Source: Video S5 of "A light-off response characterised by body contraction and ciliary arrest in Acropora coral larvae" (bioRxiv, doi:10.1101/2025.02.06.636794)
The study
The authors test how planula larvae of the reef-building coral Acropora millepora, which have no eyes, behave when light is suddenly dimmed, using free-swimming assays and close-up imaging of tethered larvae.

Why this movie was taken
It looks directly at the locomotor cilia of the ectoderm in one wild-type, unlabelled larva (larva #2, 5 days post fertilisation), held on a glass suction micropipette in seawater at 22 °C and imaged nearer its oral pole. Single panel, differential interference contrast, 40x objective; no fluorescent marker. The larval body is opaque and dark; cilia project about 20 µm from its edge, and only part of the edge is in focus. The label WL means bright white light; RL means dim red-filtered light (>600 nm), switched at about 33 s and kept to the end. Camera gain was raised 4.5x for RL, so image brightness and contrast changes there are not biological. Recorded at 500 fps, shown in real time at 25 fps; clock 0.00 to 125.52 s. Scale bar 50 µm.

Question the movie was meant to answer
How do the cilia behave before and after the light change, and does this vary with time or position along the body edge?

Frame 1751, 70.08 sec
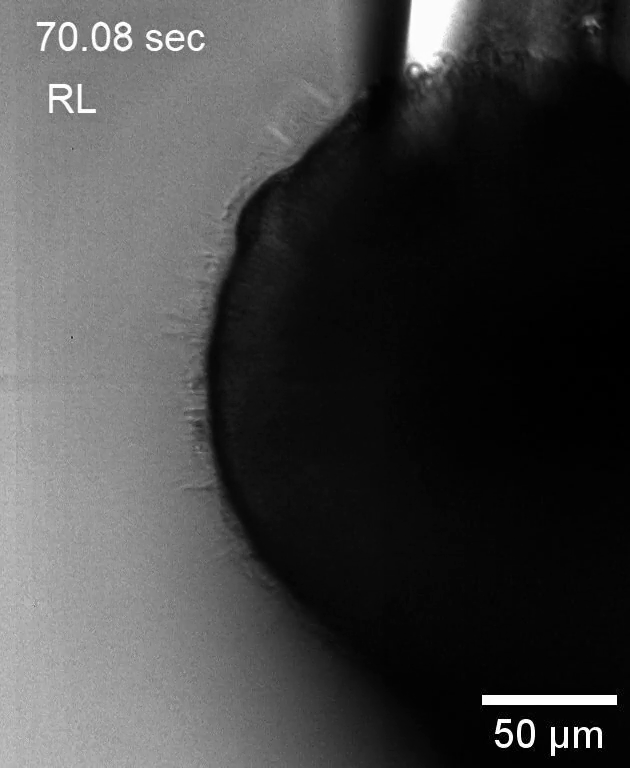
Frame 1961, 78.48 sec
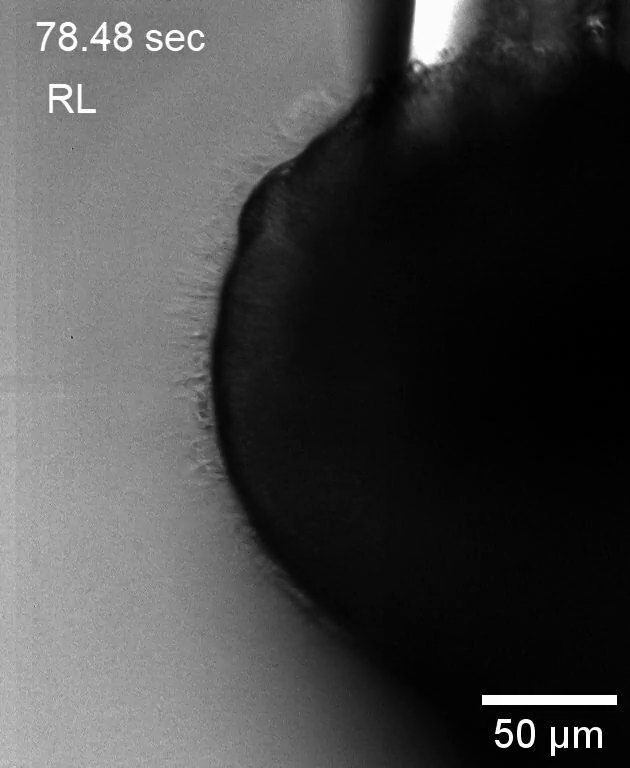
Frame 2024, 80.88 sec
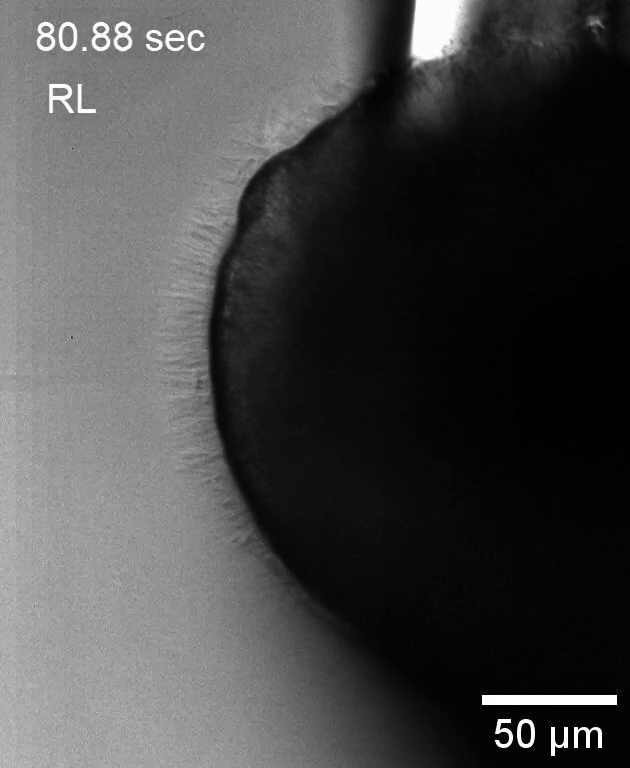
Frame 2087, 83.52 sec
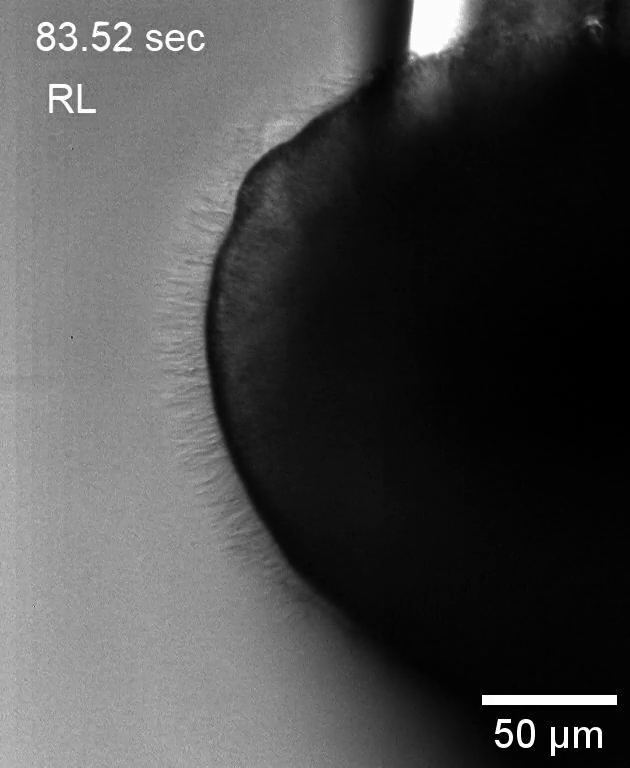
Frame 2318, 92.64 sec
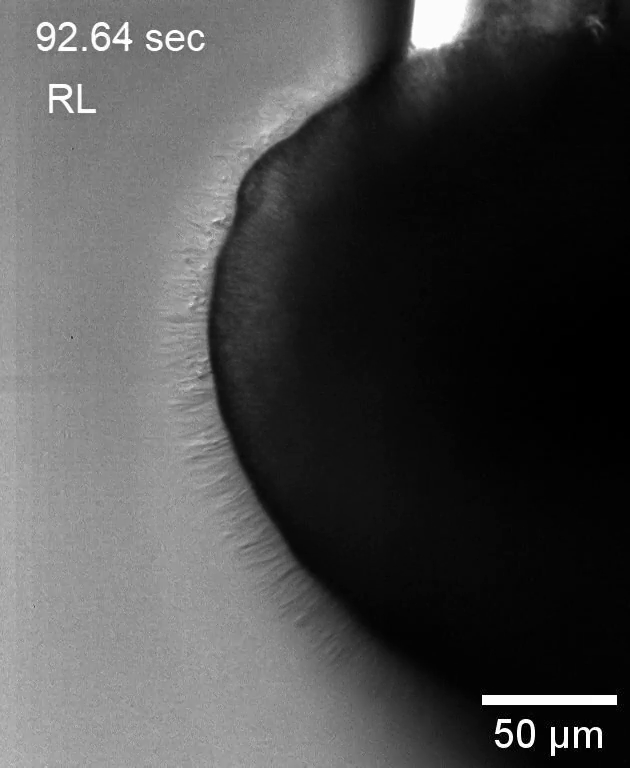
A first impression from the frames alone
Ciliary arrest begins about 44-45 s after dimming and recruits cilia in order along the ectoderm. Seen: mixed erect and bent cilia persist until about 77 s. A continuous outstretched fringe then appears near the pipette (78.48 s), covers the mid-edge (80.88 s), reaches the nearer flank (83.52 s) and the outer flank (88-89.5 s). Baseline frames never show such a fringe. Inference: the cells stop one after another over about 10 s, not on a single organism-wide command. A relayed signal, graded sensitivity or graded delays in independently light-sensitive cells could each do this. One larva with no constant-light control cannot show that dimming caused it. The other tethered larva, reported to stop within about 5 s, makes the long delay itself unexplained.

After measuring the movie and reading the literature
Cilia stop in sequence along coral larva's skin
In one tethered coral larva (one event), the cilia stopped one stretch after another over about 9 seconds, starting about 46 seconds after the light was dimmed; this is real, but the authors already measured, plotted and interpreted it.

No control can show that dimming caused this arrest. The files hold one trial of larva #2, no constant-light run and no local dimming. What follows separates what is seen from what is inferred.

Seen, in one larva and one event: the cilia beat until about 78 s, 45 s after the lamp was dimmed. A stretch around the bulge near the pipette then stops, and the stoppage moves down the flank to its last measured point at about 88 s. The order along the edge was strong in all eight versions of the stillness measure (rho 0.95-0.97, 36-38 positions, 14-18 um/s) and at every detection threshold tried. Three earlier windows showed no such order. The movement is stepped, and the first 50 um or so stop almost together. Positions closest to the pipette could not be scored.

The first reader's fringe is not a sure sign of arrest. In the upper stretch cilia resume beating after some 4-6 s by the main measure while the fringe stays up. Farther down they stay still for longer, some to the end.

The finding belongs to the source paper. The movie legend describes the spread, the Results give 23.3 um/s and the recovery zone, Fig. 4Bii and 4Cii plot it, and the Discussion proposes slow, perhaps neuropeptide, signalling. The journal version limits the rate to this individual. The spread in delays, 4-43 s, has no tested cause.

Measurements against a general travelling signal: larva #1's first arrest is near-simultaneous (rho 0.04-0.20), so the ordered first arrest is 1 of 2 larvae. The paper's flow analysis finds no consistent order. Later arrests in larva #1 ran the other way in two of three episodes, but I picked these by eye, and one weakens from 34 to 12-14 of 70 positions with a longer baseline. This hints against one fixed gradient, no more.

I had noted that the body edge of larva #2 begins to shift 1-2 s before the first arrest. A further test went against giving this weight: shifts of similar size at 26-29 s and 42-43 s were followed by no arrest, and larva #1 shows no clear step.

Ordered arrest in this larva is therefore secure; its cause and mechanism are not, and nothing in the given finding is new. Repeated dimming and constant-light trials, plus dimming one patch, would decide between a spreading signal and graded local delays.

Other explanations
1. Graded delays or sensitivity in independently light-sensitive cells. For: scattered opsin-expressing cells (cited). Against: order differs between arrests within larva #1, though that evidence depends on baseline choice. Untested; needs local dimming. About 30% as the source of the order.
2. Body deformation sets the order. For: edge movement begins about 1-2 s before the first detected arrest and continues through the sweep. Against: the edge moves nearly together and no earlier where arrest is first; comparable shifts at 26-29 and 42-43 s had no arrest; larva #1 shows no clear edge-speed step at arrest (0.29 to 0.44 um/s). About 12%.
3. Spontaneous arrest, not caused by dimming (a question of cause, overlapping the others). For: 44-46 s delay, one trial; larva #1 arrests again later with no new stimulus. Against: no comparable arrest in 77 s before it here or in 33 s of white light in larva #1 (0-3 of 70 positions in nine sliding windows); flow falls after dimming in the six-larva flow data (Figs 3, S4). About 35%.
4. Focus or view artefact. Rotation and flattening sharpen the fringe, but moving cilia inside an equally sharp fringe after about 86 s show the stillness measure is not just sharpness. About 3%.

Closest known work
PMC13245902 (opened, passages): the published version of the source; same larva, same sweep, 'apparent rate of about 23 um/s in this individual'. Nothing of the given finding is left as new.
PMC7572417 (opened, passages): Acropora tenuis step-down response; swimming falls about 10 s after dimming, about 20 s to stop. Same light response; whole-larva speed, no ciliary order in passages read.
PMC7017327 (opened, passages): review of ciliary arrests and their neuronal, gap-junction and paracrine control in other animals; no coral sweep in passages read.
PMC13499137 (opened, passages): Nematostella larvae, cilia and muscle argued to be largely independent; no moving arrest in passages read.
PMC5831833 was not used; PMC5531833 (abstract only): Platynereis arrests coordinated by ciliomotor neurons.
PMC5612019 (abstract only): Trichoplax, peptides arrest ciliary beating without synapses.

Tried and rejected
Fixed-threshold edge finder (failed on the vignetted flank), replaced by a path-traced edge. Outer-zone texture as the arrest marker: noisier, and stays high after beating resumes. Duplicate frames, gain change and focus jumps checked and rejected as causes. Body movement as the trigger: tested in a check and not supported, since similar shifts had no arrest; in larva #1 no clear step. Ordered first arrest in larva #1: tested, absent. An apparent conflict with the paper's 'recovery after all had stopped' was not pursued, because my arc probably extends beyond its measured region. Not runnable: constant-light control, repeat trials, local dimming.

